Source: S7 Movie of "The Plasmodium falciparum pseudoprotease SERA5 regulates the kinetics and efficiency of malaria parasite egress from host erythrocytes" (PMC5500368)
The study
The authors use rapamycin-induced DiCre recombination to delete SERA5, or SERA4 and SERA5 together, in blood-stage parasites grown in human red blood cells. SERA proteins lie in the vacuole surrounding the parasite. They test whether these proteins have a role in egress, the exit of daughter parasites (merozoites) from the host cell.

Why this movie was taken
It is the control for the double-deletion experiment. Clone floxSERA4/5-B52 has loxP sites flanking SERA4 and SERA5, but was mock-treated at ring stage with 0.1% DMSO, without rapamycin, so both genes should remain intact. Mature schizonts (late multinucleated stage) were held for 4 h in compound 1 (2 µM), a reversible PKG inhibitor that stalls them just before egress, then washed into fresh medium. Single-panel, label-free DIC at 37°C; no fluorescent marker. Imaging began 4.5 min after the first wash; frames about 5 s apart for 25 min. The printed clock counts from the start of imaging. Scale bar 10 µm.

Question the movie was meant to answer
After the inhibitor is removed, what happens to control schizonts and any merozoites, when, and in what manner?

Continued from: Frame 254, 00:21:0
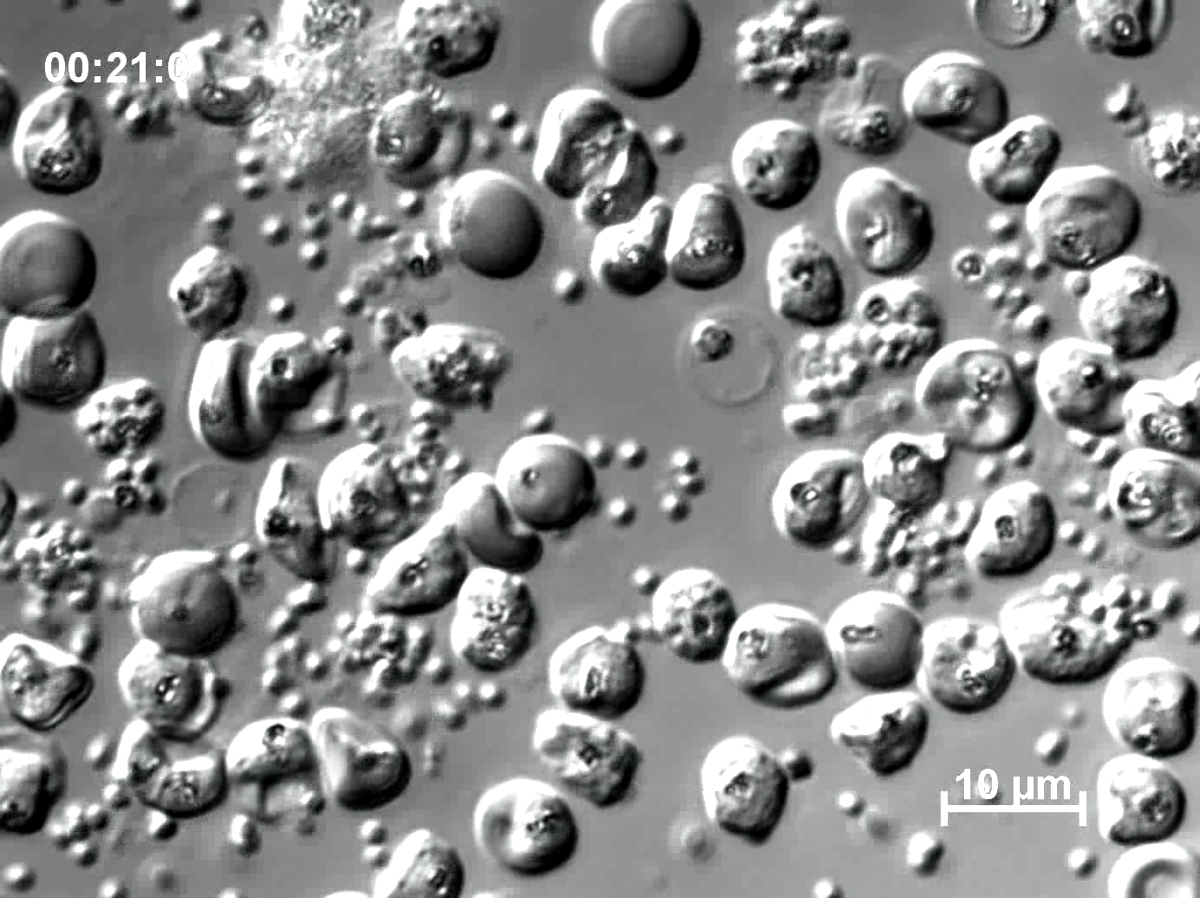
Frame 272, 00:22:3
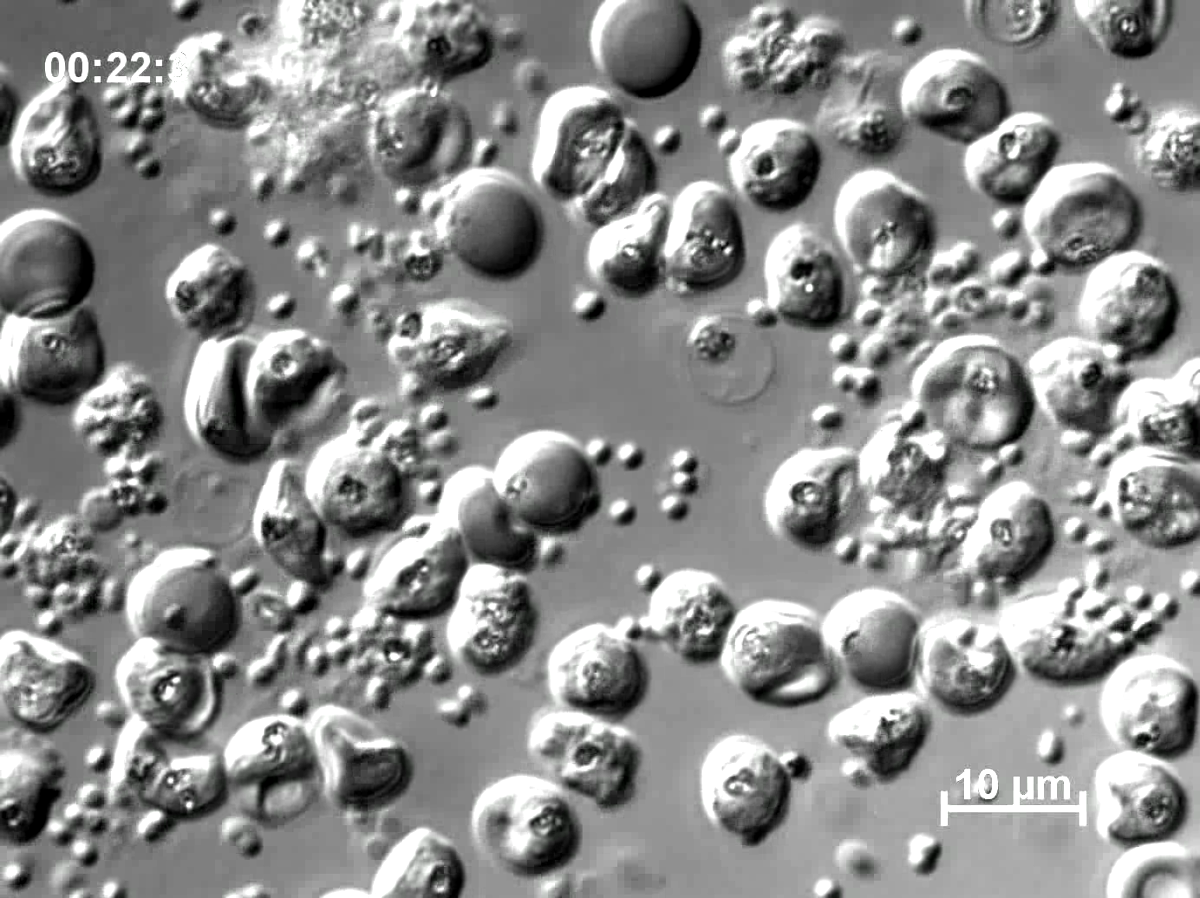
Dispersal now dominates: between about 25.5 and 27 minutes after washout the daughters of the last two ruptures spread apart, and I see no clear new burst. The upper of those two schizonts is still a compact rosette for the first 15 s or so, then loosens, and over the next minute its merozoites separate singly among the neighbours. The blurred bodies below it come in and out of focus and end as single merozoites, so they were daughters rather than host membrane.

Several closed schizonts sit beside or against these released daughters without opening. That weakens the mechanical-nudge idea and fits individual readiness better. One, just below the dispersing daughters, gradually becomes rough and streaked while keeping a refractile core. It may be approaching or beginning egress, though merozoites attached to it and pulling on its membrane could look similar.

On the left smooth cell, the point at the upper rim relaxes, although a small body stays at that edge. The dark body near the centre is the spot the cell has carried throughout, so it is not a new arrival, and I see no entry.

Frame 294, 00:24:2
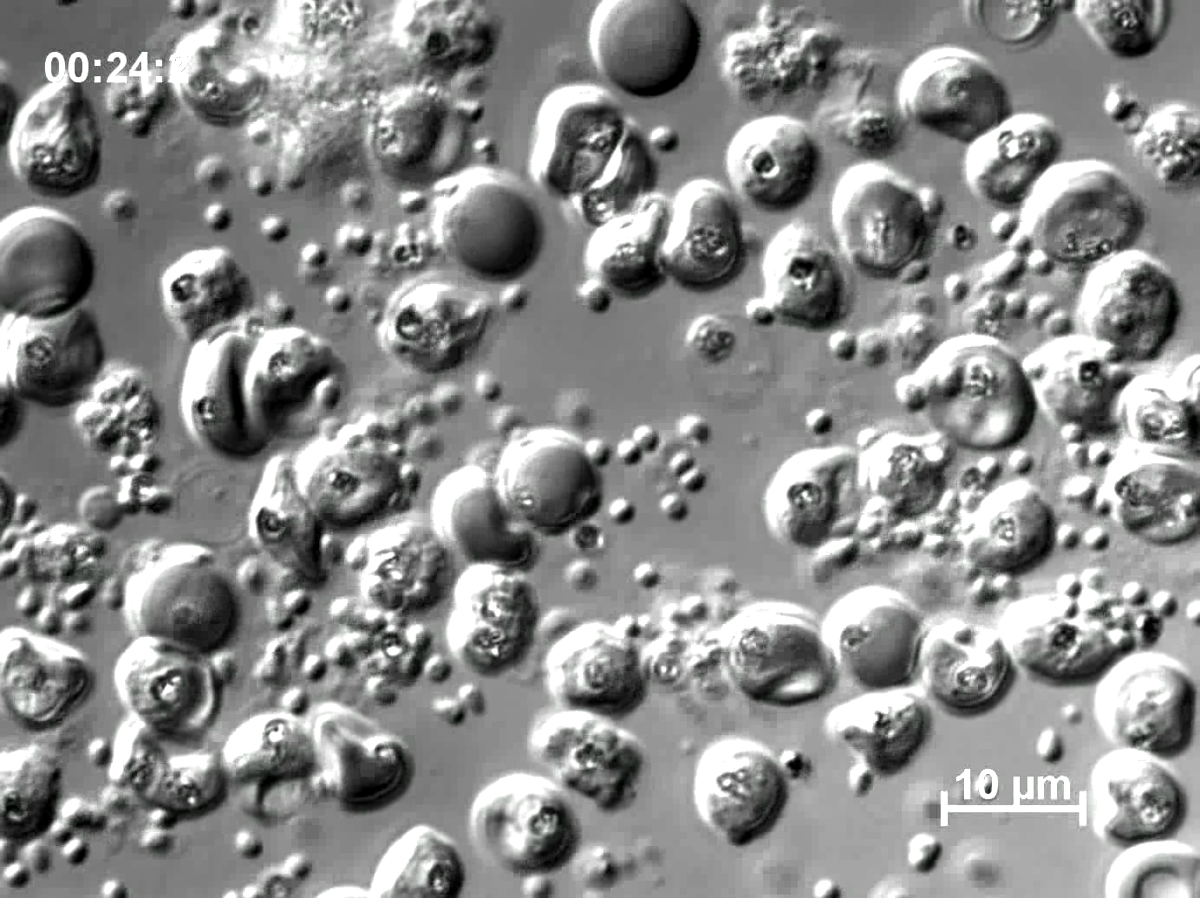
Egress resumes: about 28.5 minutes after washout, the knobbly schizont at the left end of the lower central row ruptures. It holds its lumpy outline for more than a minute, then within about 15 s gives way to separate daughters around refractile pigment, some lying against the closed schizonts on either side. Those neighbours stay shut, again favouring individual readiness over triggering by contact.

Below the two smooth central cells, an elongated, folded schizont becomes a rounded, knobbly cluster within the last 10 s or so, almost in place. Its spectrin-supported shape has probably just been lost, with the daughters still held together; turning is less likely because its surface changes too. The rough schizont in the right-hand group does not clearly disperse, so its streaking did not signal immediate rupture.

On the left smooth cell, the long-standing dark spot fades to a faint ring and a small body stays at the upper edge, without visible entry. Many schizonts remain closed at about 29 minutes, so release is far from synchronous.

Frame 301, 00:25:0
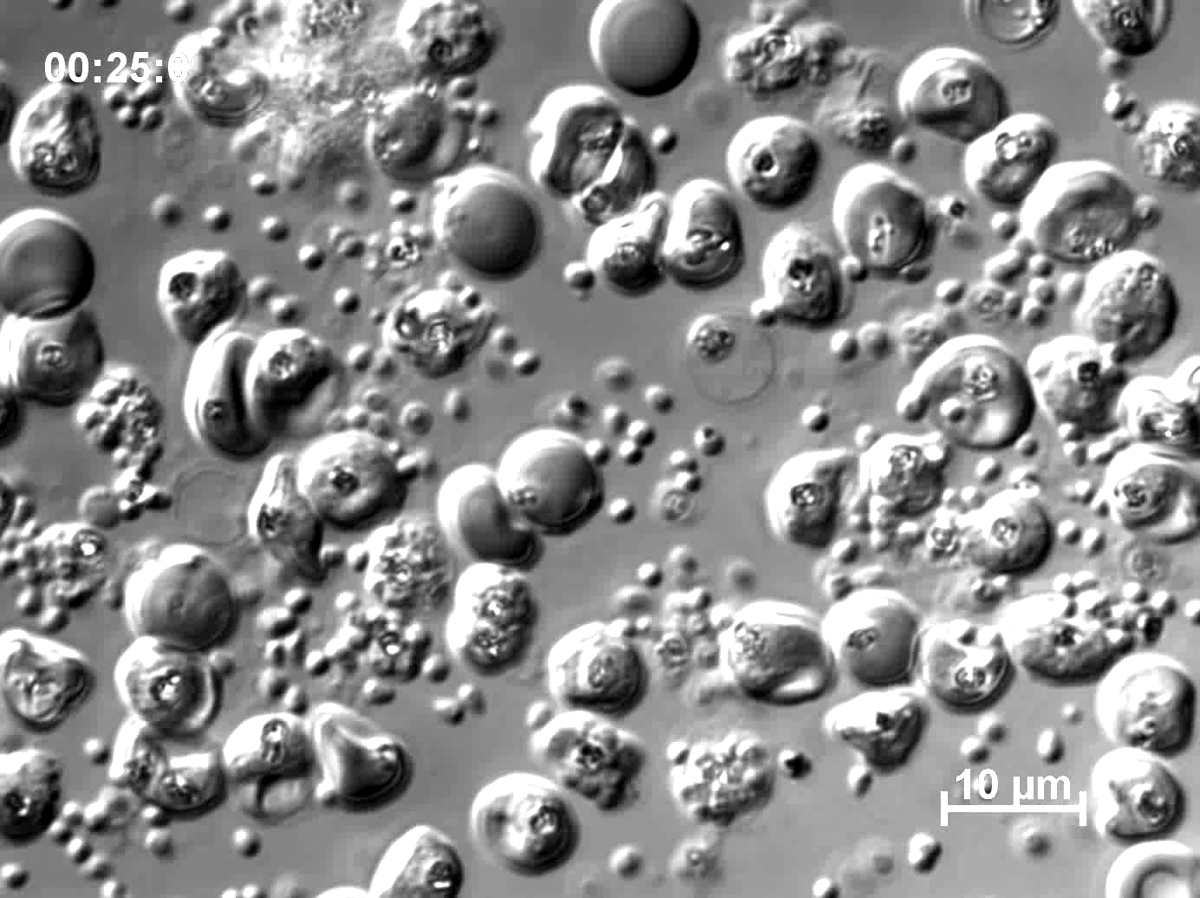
Host-membrane failure is still occurring as observation nears 29.5 minutes after washout. The schizont at the bottom centre, closed and fairly smooth, gives way within about 5 s to a rough rosette of daughters with a blurred fringe. The rosette then stays gathered for the remaining 25 s, so opening is again much faster than separation. Daughters may be held by residual membrane or adhesion to the core, though DIC cannot distinguish these.

In the central group, the lumpy cell left of the two-lobed schizont gradually shows more distinct merozoites but remains clustered; the two-lobed schizont itself stays knobbly and closed. Daughters released in the lower central row continue to spread singly.

The smooth cells still carry the small spots they had before any merozoite was free, and these only shift within them, so I see no entry. Many control schizonts remain unruptured, so with SERA4 and SERA5 expected intact, individual timing still varies by over ten minutes.

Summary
Merozoites develop inside two nested membranes, the parasitophorous vacuole membrane and the host red-cell membrane. In other work, PKG triggers SUB1 discharge into the vacuole; the vacuole rounds and ruptures, and the host membrane opens about 6 minutes later on average (PMC8167364, PMC11731718). Here, after compound 1 washout, the control schizonts stayed closed through an early lag, and their changes of outline were mostly rolling and settling. From clock 5–8 min, individual merozoites began to show through several host surfaces, probably because the vacuole membrane had failed and the host membrane slackened around them. One small body came apart quietly by about 11 min. The first burst came at clock 12:05 (16.5 min after washout), and about twenty schizonts then ruptured one by one to the end at 25 min. Each host membrane typically gave way within about 5–20 s, whereas the preceding knobbly phase could last minutes or only seconds. Daughters were thrown outward or opened as rosettes around a pigment core, and many later drifted apart. Some clusters never dispersed and many schizonts stayed closed. Merozoites attached to and deformed a smooth red cell, but I saw no convincing invasion; the spots inside the smooth cells were there from the start.

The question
Control schizonts, with SERA4 and SERA5 expected intact, resumed egress after an early delay and released separate merozoites by rapid host-membrane rupture, asynchronously from about 16.5 to 29 min after washout. Frames 00:00:0 and 00:01:2 show closed cells, 00:13:0 the first scattered daughters, and 00:19:4 and 00:25:0 the spread of release alongside persisting rosettes and unruptured schizonts.

The movie answers clearly for the timing and manner of host rupture. It answers only partly for vacuole rupture, which is inferred here from merozoite visibility, and for the fate of merozoites after release. It cannot by itself show what SERA proteins do; that needs the matched rapamycin-treated parasites. In their companion movie, compact merozoite clusters are already present by clock 8 min, before any burst here.

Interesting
1. Opening and dispersal can separate. The rosette at the top of the right-hand group is still clustered at 00:25:0, nearly nine minutes after opening. Another right-hand schizont lost its pale host compartment at about 14.5 min but opened into a rosette only at about 19.5 min. Residual membrane or adhesion to the core may hold daughters. I am confident of the delays, not the cause. Label host and vacuole membranes and count retained merozoites.

2. Surface state seems to mark readiness. Several knobbly schizonts ruptured, while many folded ones, such as those at lower left, stayed closed. Folded cells may be less mature or slower to restore PKG signalling. I am moderately sure, since some ruptured without a long knobbly phase, and the grape-like cell at the upper right edge showed its daughters from the start yet never burst. Score surfaces blind alongside a calcium reporter and a vacuole-membrane marker.

3. A pale ghost holding a pigmented body is clear in the central space at 00:19:4 and persists at 00:25:0, without releasing daughters. It could be a host cell that lost haemoglobin while its parasite was immature or dead. I am unsure, because it drifted into focus. Track ghosts with a haemoglobin-absorbance channel, a DNA dye and a viability dye.

